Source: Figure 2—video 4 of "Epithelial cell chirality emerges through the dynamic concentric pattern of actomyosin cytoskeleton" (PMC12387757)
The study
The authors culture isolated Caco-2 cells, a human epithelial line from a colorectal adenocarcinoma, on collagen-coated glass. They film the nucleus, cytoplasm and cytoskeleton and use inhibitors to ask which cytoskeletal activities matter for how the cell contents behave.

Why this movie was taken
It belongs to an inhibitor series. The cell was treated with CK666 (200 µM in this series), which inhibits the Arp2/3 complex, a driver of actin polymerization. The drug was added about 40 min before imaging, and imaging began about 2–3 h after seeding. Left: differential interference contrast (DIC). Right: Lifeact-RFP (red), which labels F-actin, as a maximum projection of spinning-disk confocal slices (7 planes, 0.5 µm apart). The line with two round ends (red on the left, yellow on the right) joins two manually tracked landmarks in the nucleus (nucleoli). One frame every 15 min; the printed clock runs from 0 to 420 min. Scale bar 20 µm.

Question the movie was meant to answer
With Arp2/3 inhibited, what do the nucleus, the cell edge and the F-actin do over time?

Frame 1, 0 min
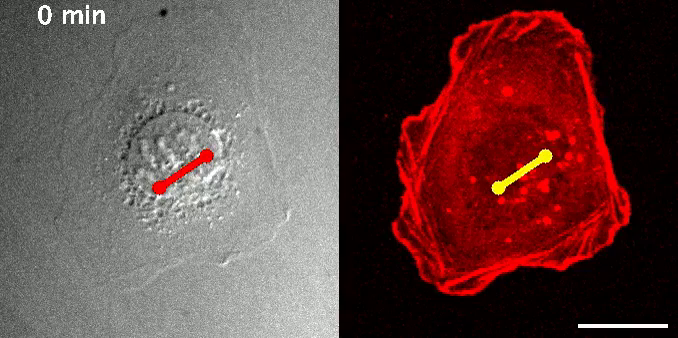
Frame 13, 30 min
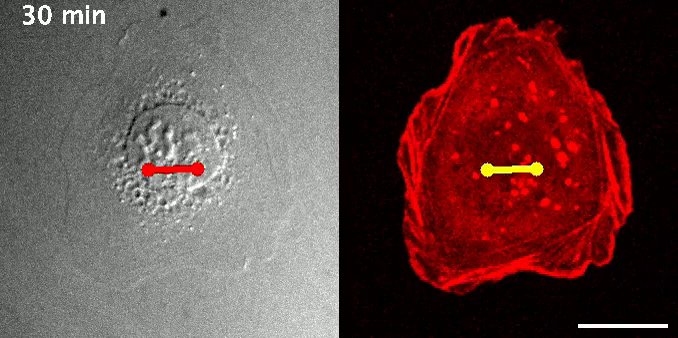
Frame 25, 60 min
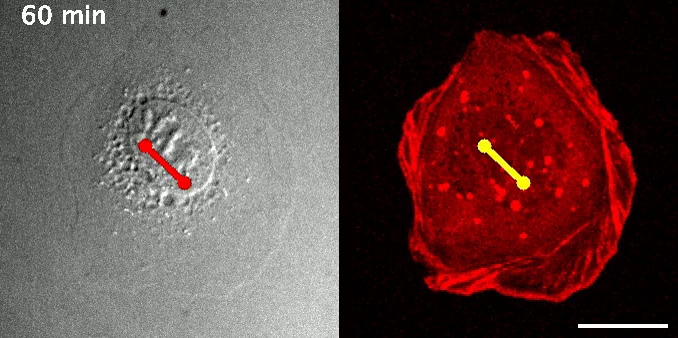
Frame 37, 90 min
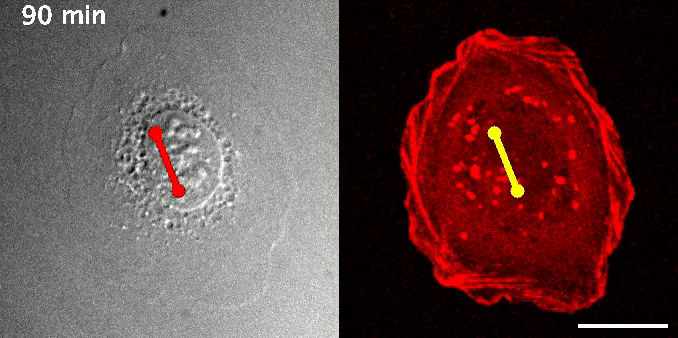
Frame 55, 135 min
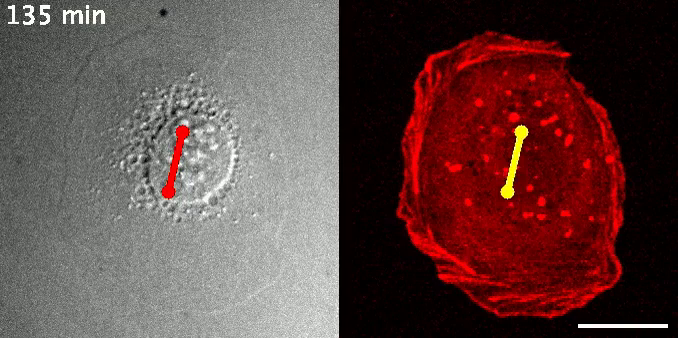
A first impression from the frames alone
The bundles slant the opposite way from what passive dragging by the rotating cytoplasm should give. Seen: nucleus and organelles turn clockwise, and most oblique bundles have their outer end displaced clockwise from their inner end (about 60-75% of oblique F-actin by the earlier notes; clear at the lower right and upper right at 360-420 min). Inference: if outer ends were held at fixed adhesions and a clockwise-moving cytoplasm dragged the inner ends, the outer ends would lag anticlockwise. Material sliding inward along these bundles would also move anticlockwise. So neither simple drag nor simple inward sliding fits the shared handedness. Clockwise motion would fit transport outward along the bundles, for example myosin-bound cargo or meshwork moving toward barbed ends near adhesions, or a twist from formin-driven growth. The outer ends might instead move clockwise themselves. This sharpens the earlier caution that rotation might tilt the bundles. The relation holds even if the image is mirrored.

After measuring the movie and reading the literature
Edge actin bundles tilt against simple dragging
In this one cell, at all 29 time points, most oblique actin at the rim leans with its outer end shifted clockwise, the sense in which the nucleus turns and not what dragging of free inner ends would give; the source paper already reports this tilt and suggests, without measuring it, an outward clockwise flow along the cell's underside.

What could not be tested comes first: this movie has one frame per 15 min and no adhesion marker, so flow along the bundles, ventral flow and the motion of individual bundle ends are out of reach. The cause of the tilt remains inferred.

The tilt itself is seen. In this one CK666 cell the nucleus turns 369 degrees clockwise. Among oblique rim actin, on average 75% of the signal has its outer end displaced clockwise, above half in 29 of 29 time points and in 8 of 8 sector means. Mirroring a frame inverts the score and synthetic cells score correctly. The lean is modest: most bundles run nearly along the edge. It is present at the start and does not grow. The rim pattern shows no net shift between frames.

It repeats clearly in 1 of 5 other movies, the DMSO control (0.61, 28 of 29). Several measurements sit awkwardly with a flow explanation. The nocodazole cell rotates with little bias (0.53, 14 of 21). The SMIFH2 cell rotates with 0.54, though 25 of 29 points exceed half. Tilt does not rise with rotation speed (r = -0.32), and the inner bundle zone drifts slightly clockwise, so weak drag is not excluded. Blebbistatin is at chance (0.50, 19 of 41) and CN03 is at 0.44. Each is one cell.

The source paper already reports the pattern. It calls the bundles dextral and the microtubules sinistral, noting that a clockwise centre would give the microtubule pattern from radial filaments; Figure 1E draws the two opposite tilts. In control cells bundles carry vinculin at both ends and are nearly immobile ventrally, while a dorsal ring moves clockwise and inward. Its model yields an outward, clockwise ventral flow, with which the authors propose the fibres align. That gives this lean, but the ventral flow is modelled, and the supporting data are from control cells.

So the reader was right that dragging of free inner ends predicts the opposite tilt, and close to the published idea in suggesting an outward component. Myosin cargo on the bundles as the driver is not supported, since rotation survives loss of tilted bundles in SMIFH2. Formin-driven twist remains open for the tilt alone.

The nearest opened paper outside the source finds, by my geometry, the same fibre handedness in fibroblasts with anticlockwise swirling, and reduced tilt after Arp2/3 subunit knockdown. Persistence of tilt under CK666 is the only residue, in one cell, and Figure 2A already shows it. The finding is real, ordinary for this system, and published.

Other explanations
(1) Formin-driven filament twist at adhesions: about 20%, for tilt only. For: SMIFH2 abolishes tilted fibres. Against: SMIFH2 has other targets and removes the stress fibres themselves. Not excluded. (2) Tilt inherited from shape or spreading: about 12%. For: present at 0 min in an angular cell, no build-up. Against: 8 of 8 sectors and the control share the sign. (3) Passive drag of inner ends: about 4%. For: weak clockwise drift of the inner zone. Against: predicts the opposite lean; the paper uses that geometry for microtubules and for radial fibres in SMIFH2. (4) Outer ends sliding clockwise: about 3%. Against: rim shift 0 deg per step, 4 clockwise and 5 anticlockwise; turnover within 15 min could hide motion. (5) Myosin cargo moving outward along bundles as the driver: about 3%. Against: rotation continues without tilted bundles in SMIFH2 and the dorsal ring moves inward; actin polarity untested. (6) Artefact: under 2%, by mirror and synthetic controls. Remainder: unspecified.

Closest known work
PMC12387757 (source, opened) is the nearest: same tilt, same rotation sense, and a flow-alignment explanation. What is left is only a tilt measurement for this one CK666 cell. PMC9922260 (opened): fibroblast radial fibres tilt to the right from adhesion to centre axis, by my geometry the same handedness, yet transverse fibres swirl anticlockwise; ARPC2 knockdown reduces tilt there. PMC6432717 (opened): confined fibroblasts swirl anticlockwise with their nuclei; latrunculin-treated keratinocytes swirl clockwise (12 of 40 cells), nuclei following; those are radial fibres on islands.

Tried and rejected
Elongated outline as the cause: sign holds in 8 of 8 sector means and with either reference axis. Tilt building with rotation: none by thirds, correlation -0.32. Outer ends moving clockwise: no rim shift. Mirror or sign error: excluded by mirrored frame and synthetic cells. An independent interior flow speed: dropped, because the interior band crosses the annotation and the ring band correlates at only 0.07. Fast flow along bundles: not testable at 15-min steps.

